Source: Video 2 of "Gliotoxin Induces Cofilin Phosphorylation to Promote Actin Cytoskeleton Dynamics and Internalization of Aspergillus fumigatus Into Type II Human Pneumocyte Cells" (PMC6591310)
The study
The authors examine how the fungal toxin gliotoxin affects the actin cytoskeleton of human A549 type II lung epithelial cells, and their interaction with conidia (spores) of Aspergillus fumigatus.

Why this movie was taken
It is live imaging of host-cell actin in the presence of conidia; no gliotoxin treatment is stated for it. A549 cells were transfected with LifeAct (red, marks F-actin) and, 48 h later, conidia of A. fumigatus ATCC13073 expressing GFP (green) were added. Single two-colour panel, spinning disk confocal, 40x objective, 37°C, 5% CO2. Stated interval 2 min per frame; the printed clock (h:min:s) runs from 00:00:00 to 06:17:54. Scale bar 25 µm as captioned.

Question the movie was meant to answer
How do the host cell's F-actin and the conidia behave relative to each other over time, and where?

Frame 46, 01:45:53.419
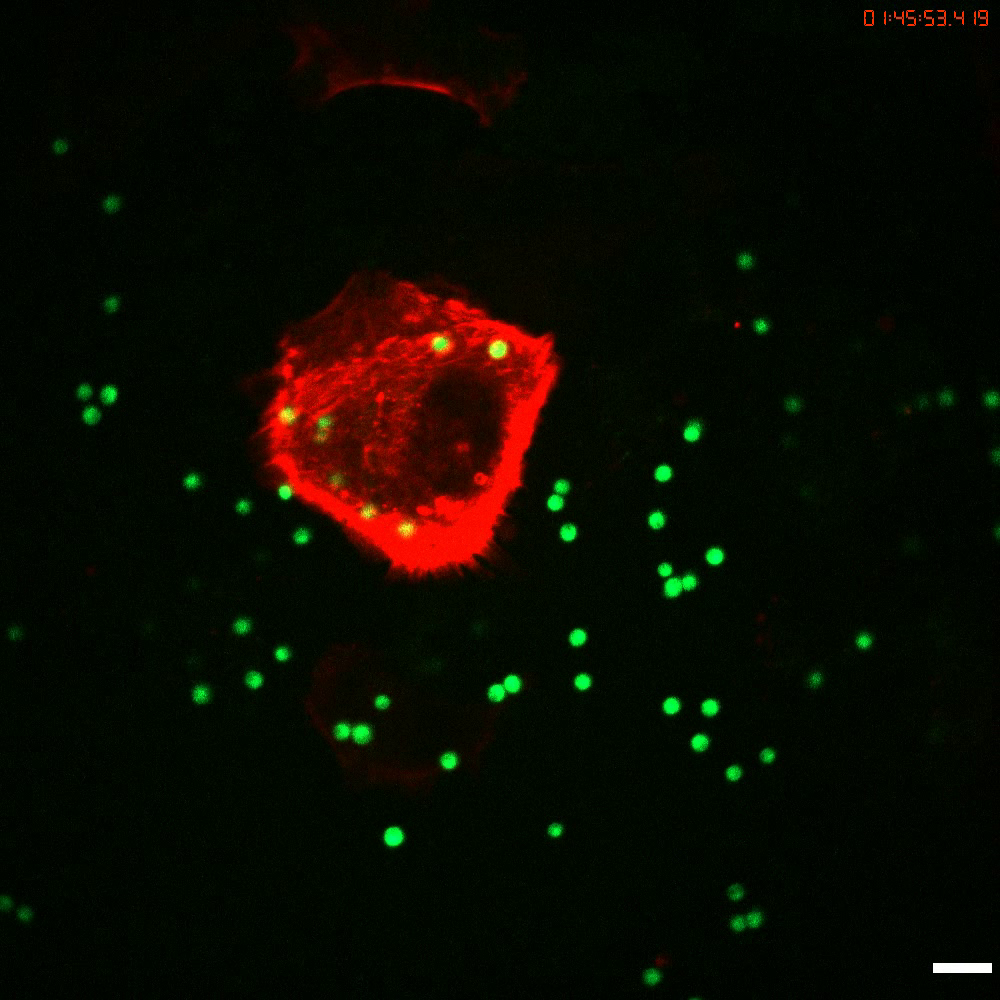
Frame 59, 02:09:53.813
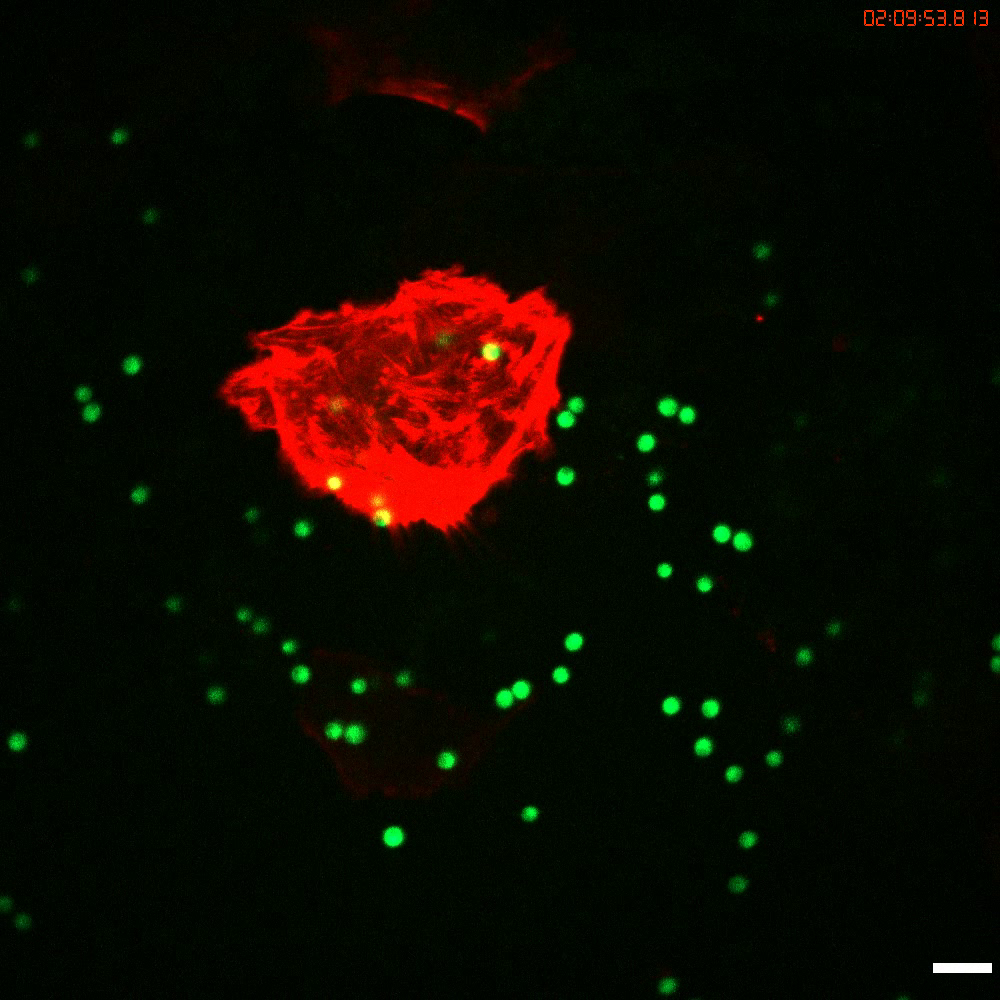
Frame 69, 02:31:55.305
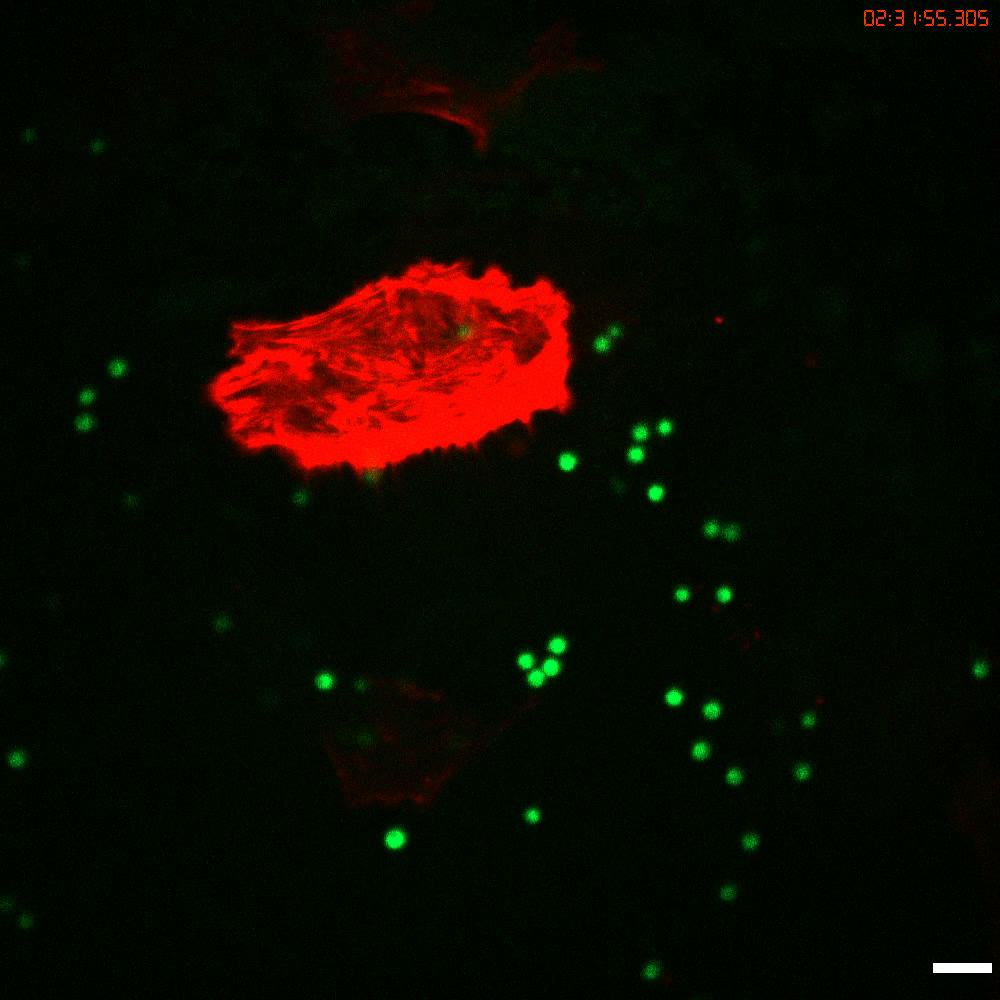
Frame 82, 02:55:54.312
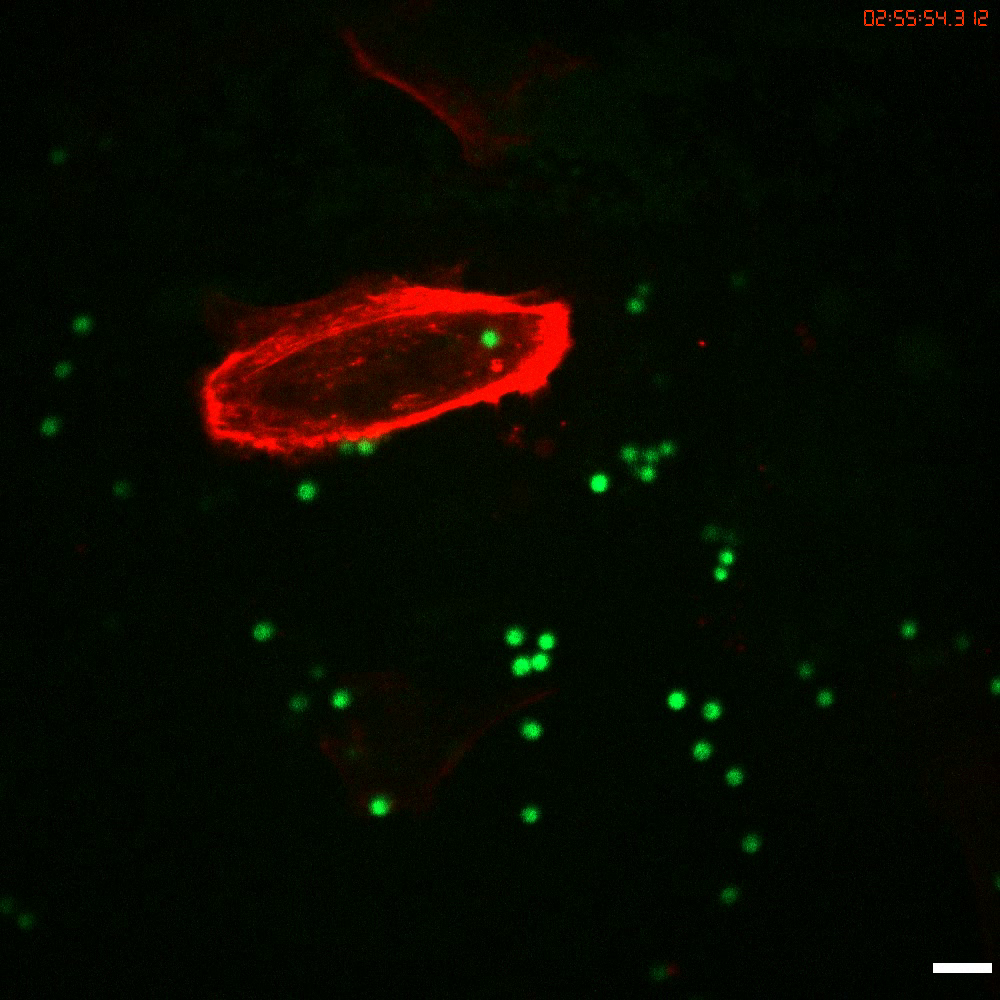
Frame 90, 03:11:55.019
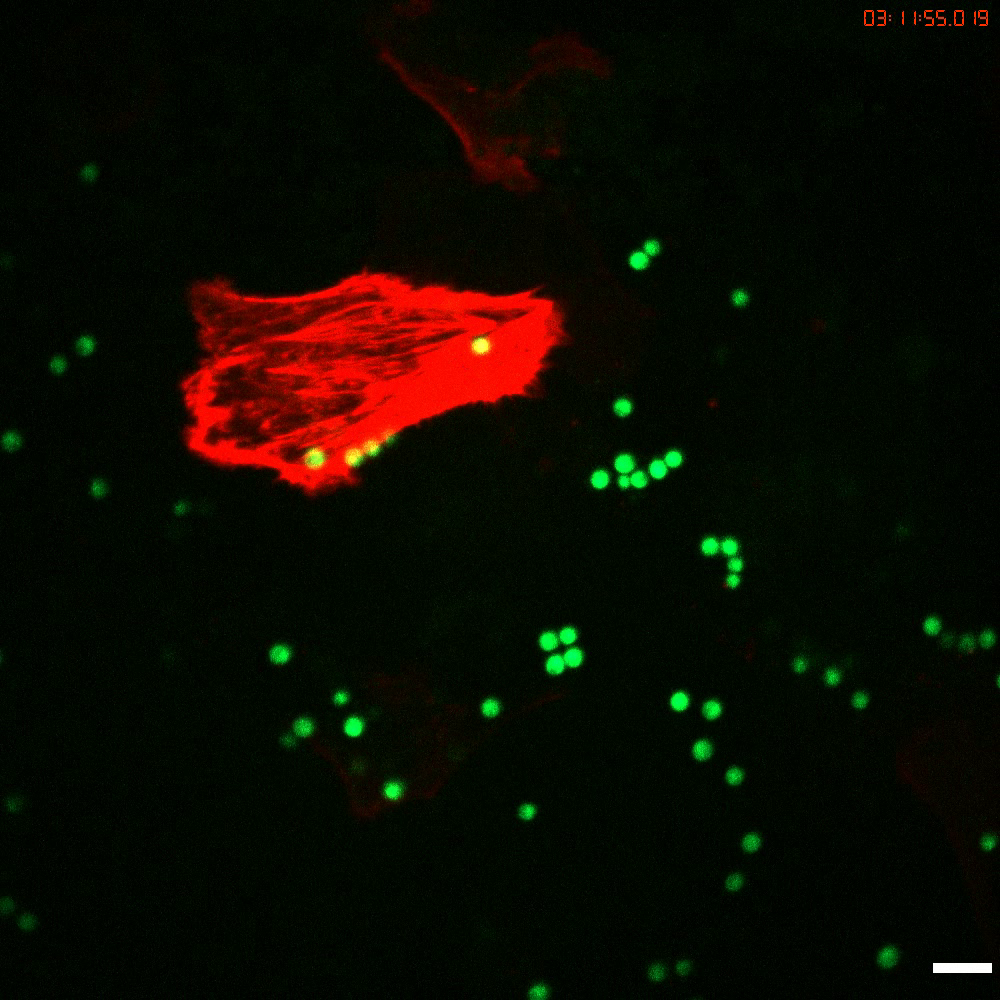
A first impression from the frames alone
The spore that showed the LifeAct ring appears to swell little while others enlarge. Seen: by eye, this conidium is about the same width near 1:46-2:08 as at 6:18. Outside conidia that were similar in width early on become clearly wider, and the grouped spores in the same cell also look larger. Established: swelling is the first step of conidial germination and requires metabolic activation. Inference: if this spore was fully enclosed early, its compartment may hold back swelling, and the grouped spores, which arrived later, may be less restricted. Its identity is followed through samples with focus changes, and brighter GFP elsewhere can exaggerate width.

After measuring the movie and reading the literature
Spore that "did not swell" was partly defocused
One fungal spore inside a lung cell looks as if it hardly swells, but when the focus passed through it, it had swollen as much as outside spores until about four hours; after that it is always blurred, so a smaller, later lag in this one spore can be neither shown nor excluded.

Untested first: the movie has no z-stack and no compartment marker, green is saturated, and the finding rests on one spore in one cell. The cause of any late size difference therefore cannot be settled here.

Swelling is the first visible step of conidial germination (established knowledge). The first reader saw one conidium, ringed early by LifeAct inside an A549 cell, that seemed not to swell, and suggested that its compartment held it back.

The spore can be followed to the end without a visible swap. Its raw width grows only about 12%, while the outside median rises from 17.4 to 27.4 px. It does look small at the end.

The strong form of the claim fails. In six of six frames where the plane cuts sharply through the spore (57, 68, 88, 107, 115, 118), it is wider than the median outside spore of the same frame. From frame 57 to 115 it grows 19%, and the outside median 18% (10-17 outside spores per frame). So for about two hours after the ring described in the paper at 1:55:54, there was no hold-back.

After about 4:10 the spore is never sharp again. Blur matters: the same spore drops from 21.1 to 16.5 px between frames 118 and 119. Outside spores calibrate the loss: a typical 8% or 18% at the blur levels of its best late frames. This correction raises the late 20 px to about 21.6-24.4.

That does not close the gap, and this counts against a pure focus account. Outside medians are then 24.7 and 25.8 px (N=14, 20), and among late sites at matched blur the spore reads smallest, 19.2 px against 20.6-30.0 at 11 others. A real late lag of this spore remains about 45% likely. A few outside spores are nearly as small, and grouped spores in the same cell do swell, so ordinary variation is at least as good a cause as the compartment (inference).

The other movie is also mixed: one internal spore stays about 9-10 px beside a large one, but small spores lie outside too.

The paper's searched text reports no spore size; Figure 5 plots only percent internalised; Supplementary Figures S2 and S3 were unavailable. Delayed germination with A549 cells, about 2 h, is known at population level (PMC4821987). I commit to this: early non-swelling is a focus artefact; the late lag is undecided and not evidence for restriction by enclosure.

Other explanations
1. Blur alone explains the whole late gap (about 25%). For and against as above; it would need the strong end of the calibration.
2. Real late lag from ordinary spore variation (about 30%). For: a few outside spores are near S's size late (20.6-21.6 px sites; 20.9 and 22.9 px at f176). Some small outside spores are late arrivals.
3. Real late lag because the compartment restricts swelling (about 15%). For: late residual gap; paper describes an actin ring at 1:55:54; A549 cells delay germination. Against: no lag for two hours after the ring; grouped spores in the same cell reach about 29 px (fixed-level areas partly inflated by contact). No compartment marker: untested.
4. Mixed or other, including uncalibrated saturation (about 30%). Identity swap is under 3%.

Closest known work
PMC4821987 (opened) is nearest: germ tubes appear at 6 h in medium and are delayed about 2 h with A549 cells; internalised conidia viable at 20 h; 59% LAMP-1 positive at 8 h. Same: host cells slow A. fumigatus development. Differs: population germ-tube counts, not single-spore width, enclosed against free. Left as new: nothing demonstrated; only an undecided late lag of one spore.
PMC8198894 (opened): LifeAct and LAMP1 A549 lines, actin rings, warning that LifeAct may alter internalisation. Differs: pre-swollen conidia, no size tracking in the passages read.
PMC6200801 (abstract only): bronchial cells inhibit germination of extracellular conidia.
PMC3132740 (abstract only): germinated conidia are internalised more efficiently.

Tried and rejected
Free disc-model fits did not finish. Half-maximum profiles fail in clusters. The first seed followed the wrong neighbour. Automatic outside tracks break or merge in clusters, so same-frame populations were used; the method does detect swelling, e.g. outside spores from 17.9 to 28.2 and 14.8 to 27.6 px. An earlier same-frame list had duplicate detections and was redone without them. The idea that focus explains the whole late gap (75% in my first draft) was lowered after calibration.

